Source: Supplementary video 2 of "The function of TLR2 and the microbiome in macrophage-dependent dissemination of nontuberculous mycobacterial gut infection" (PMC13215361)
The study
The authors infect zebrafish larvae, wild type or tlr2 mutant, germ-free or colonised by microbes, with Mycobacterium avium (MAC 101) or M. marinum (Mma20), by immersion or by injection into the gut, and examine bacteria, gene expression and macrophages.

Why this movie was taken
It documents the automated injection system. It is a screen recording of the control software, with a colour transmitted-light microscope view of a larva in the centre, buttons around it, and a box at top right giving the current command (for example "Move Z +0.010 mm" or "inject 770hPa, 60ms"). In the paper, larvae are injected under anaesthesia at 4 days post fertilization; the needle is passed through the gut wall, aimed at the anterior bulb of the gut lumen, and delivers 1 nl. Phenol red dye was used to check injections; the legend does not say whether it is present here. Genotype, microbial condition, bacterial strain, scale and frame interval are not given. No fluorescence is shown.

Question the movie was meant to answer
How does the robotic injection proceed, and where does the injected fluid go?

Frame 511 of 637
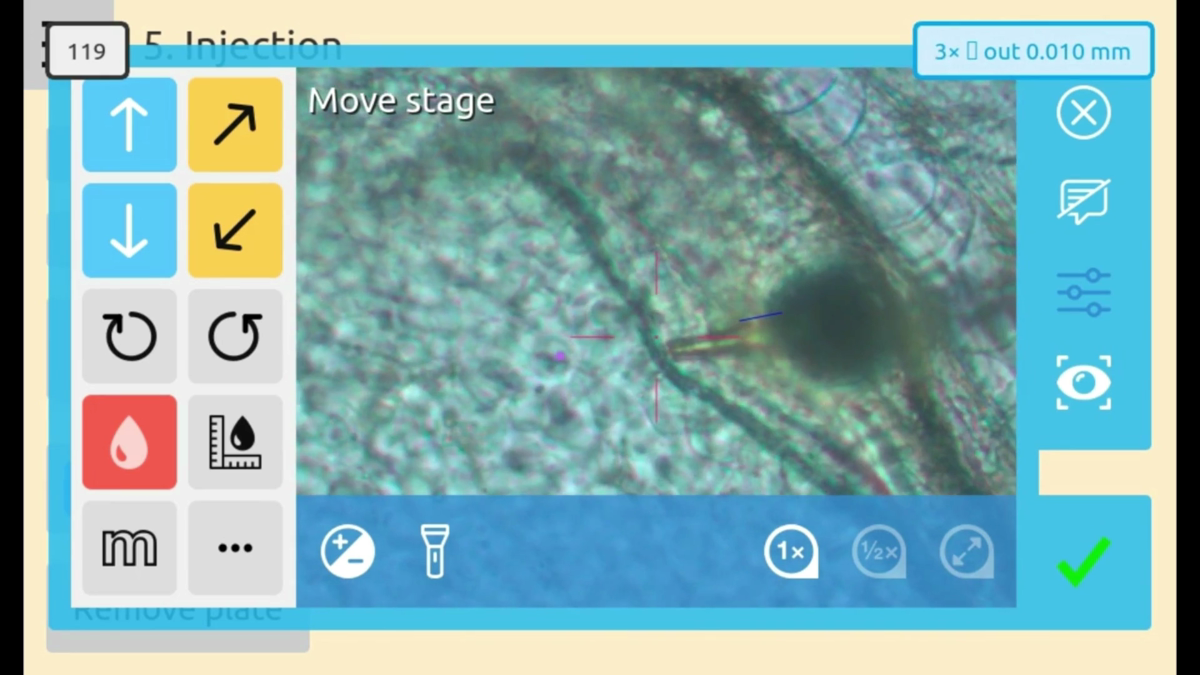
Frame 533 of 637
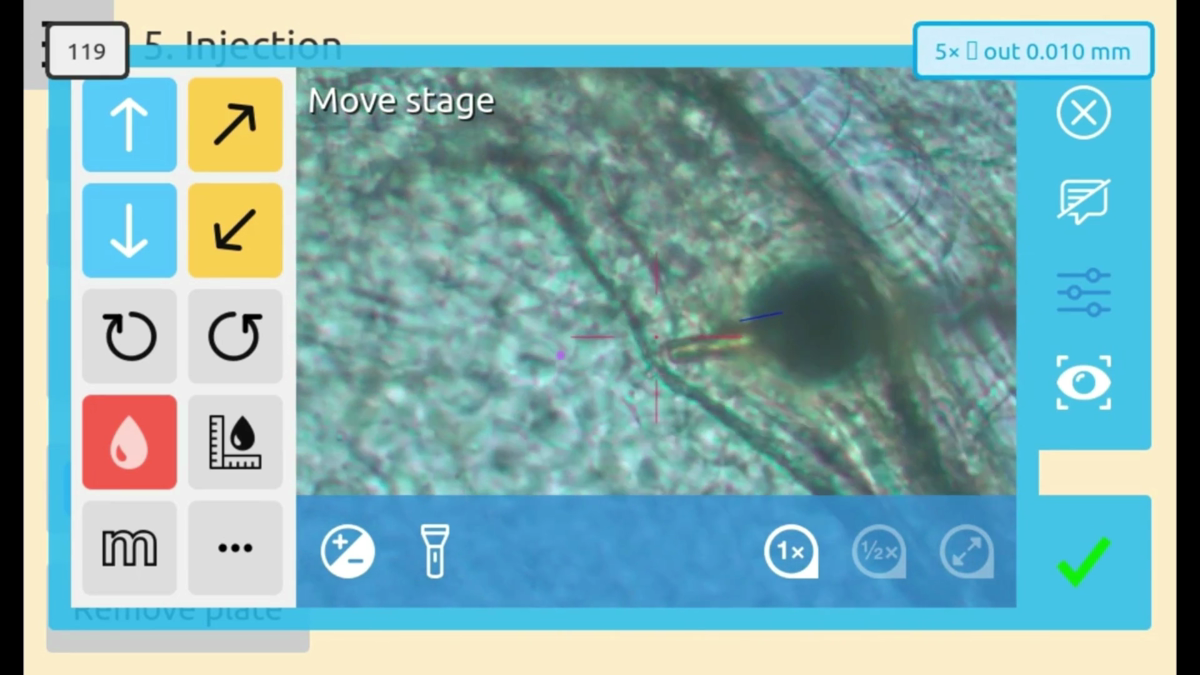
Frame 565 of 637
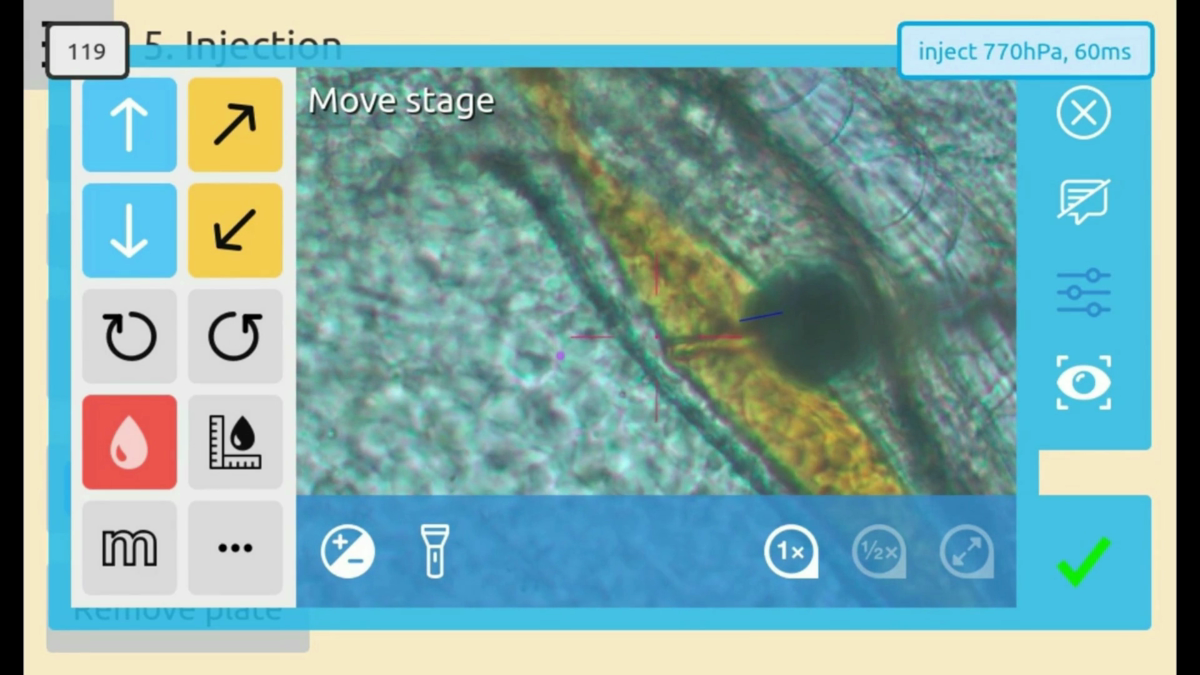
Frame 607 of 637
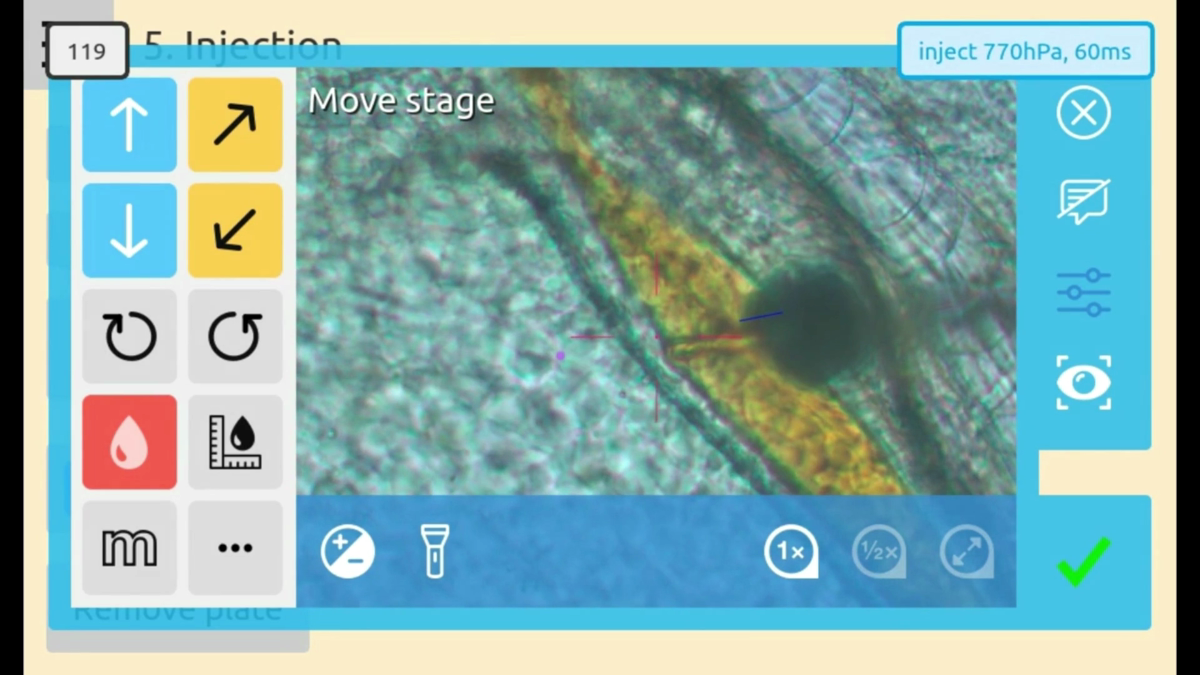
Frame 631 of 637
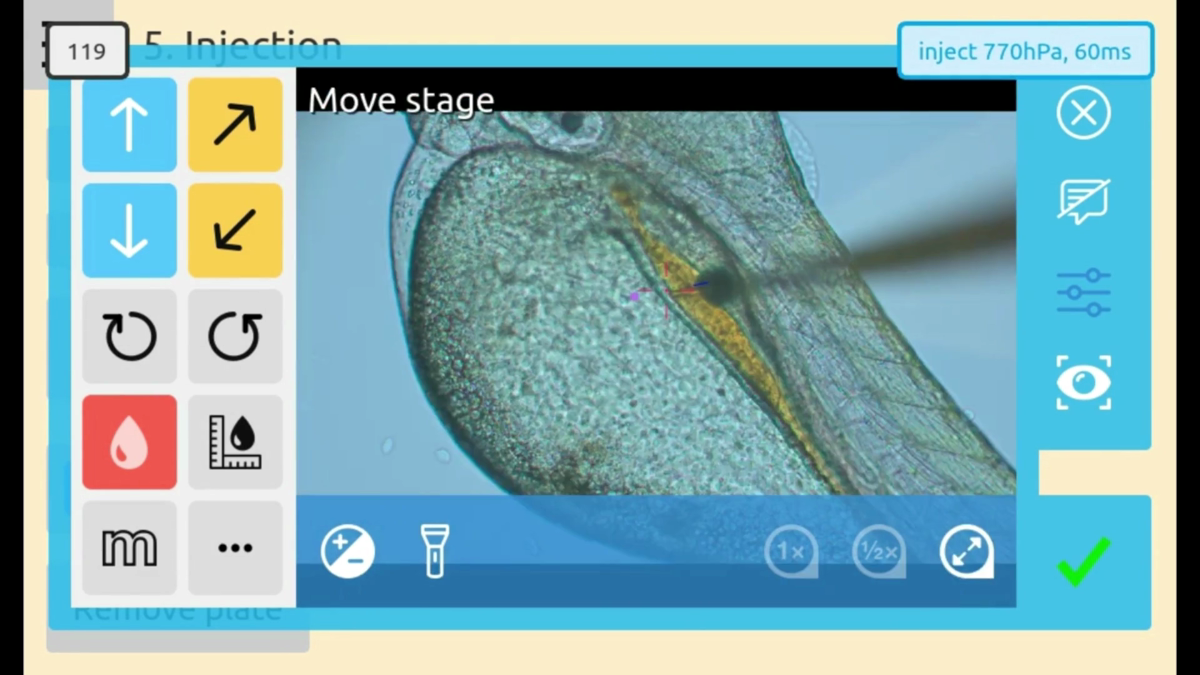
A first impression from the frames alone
The dye fills only the yolk-side half of the presumed gut band, so the needle may cross another tissue first. Seen: after the pulse, tint occupies a sharply bounded strip next to the yolk. The broad granular tissue dorsal to it, treated until then as part of the gut band, stays untinted. The needle's line runs over or through this zone, and the dark disc sits on it. Inference: the band holds at least two compartments, a collapsed gut lumen and a separate tissue (thick dorsal gut wall, uninflated swim bladder, pancreas, liver or kidney tubule region). If the needle traverses that tissue, each injection adds off-target damage that immersion does not. Transmitted light in one projection cannot prove that it was pierced.

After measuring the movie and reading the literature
Gut dye fills one strip, sparing neighbouring tissue
In the one larva and one injection filmed, dye fills a single sharp strip beside the yolk and leaves the neighbouring tissue clear, but the needle's dark blur hides whether that tissue was pierced on the way in.

What cannot be tested comes first: nothing in this recording identifies the clear tissue or gives the needle's depth. There is one larva and one pulse, and the other two movies contain no injection.

The observation itself is confirmed, in 1 of 1 pulse. Between frames 551 and 553 a yellow-orange fluid fills a long strip beside the yolk, which does not spread for the rest of the close view. The tissue on its dorsal side stays almost clear: its colour change beyond that of muscle is about one twentieth of the change in the strip, so a trace leak is not strictly excluded. The tint does not touch the yolk edge either; a thinner clear rim lies there.

I first took the dorsal shift of the granular tissue as evidence that the lumen opens and pushes it aside. A control removed that argument: muscle blocks moved a mean of 4.2 px against 4.6 px in the granular blocks, while yolk hardly moved. The trunk and the granular zone move together away from the yolk when fluid enters. That fits filling of a space between them but does not show compression of the granular zone.

Clear rims on both sides fit a lumen inside a gut wall. In Figure 10, three of four injected larvae show a bacterial bolus narrower than the authors' gut outline; the fourth has scattered clumps. The dorsal zone is wider than the ventral rim, and both Mma20 larvae show a dark body dorsal to the outlined gut. An overlapping organ such as an uninflated swim bladder is therefore plausible (inference); inflation is reported at 3.5-4 dpf (PMC8963489).

Whether the needle crosses such an organ cannot be told. Its sharp part lies entirely over the tint, and the dark disc covers the rest of its projected path. The disc is no landmark: it grows about fivefold between frames 377 and 385 and slides with commands. It is probably the blurred shaft or a dent in the skin (inference).

The source paper prints these stills in Figure 3B, states transmural insertion and exclusion of leaking larvae, and compares with PBS injection in Figures 11 and 12. It reads slower macrophages in PBS-injected, microbe-colonised tlr2 mutants as a wounding effect, in line with its tail-wound work (PMC7917198). Needle injury was thus considered; a map of the pierced tissues is missing. This is an ordinary filled lumen with an untested caution. A 3D stack of the track with labelled gut, pancreas and swim bladder would decide.

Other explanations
1. Needle passes through a separate dorsal organ: about 15%. For: wide distinct zone, shaft arrives from the dorsal side, dark body dorsal to the gut in Figure 10C. Against: no visible shaft segment lies in the zone and no dye track is seen in it; entry may be directly above the lumen. Neither excludes crossing under the disc.
2. Dye outside the gut, in the coelom or on the yolk surface: about 5%. For: strip runs along the yolk. Against: clear rim between tint and yolk, taper, no spread.
3. Granular zone is partly unfilled lumen: under 5%. Against: sharp border. The displacement test does not exclude it.
4. Focus or compression artefact: under 1%; 28 b* against null SD 0.70.

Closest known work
Nearest outside paper opened: PMC8963489 (in passages), phenol-red-marked injections into named sites of 3-4 dpf larvae, leaking yolk-injected larvae discarded, swim bladder inflating at 3.5-4 dpf; different target, no gut needle track.
PMC13215361 (opened, source): same stills, injection wounding considered; dorsal tissue not identified.
PMC7917198 (opened in passages): slower tlr2-mutant macrophages after tail wounding; tail cut, not gut injection.
PMC10281257 (opened in passages): swim bladder inflation; did not supply the anatomy needed.
PMC13055049 (abstract only): robotic larval injection at other sites.
Left as new: only the question of which tissue lies on the needle track, which this movie does not answer.

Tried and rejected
Displacement as proof that the granular zone is pushed aside: withdrawn after the muscle control moved equally. Leak over time: the rise of about 3 b* before the pulse follows needle and focus commands, and the post-pulse excess is about 1.3 b*. Disc as swim bladder or gas: rejected, because it moves and changes size with commands. Locating the skin entry from the disc: failed, as it is not fixed to tissue. Needle depth: no calibration. First disc threshold (L below 25) found nothing; 36 finds it. Searches for a paper mapping needle tracks in larval gut injection found none, and anatomy searches did not settle the tissue.

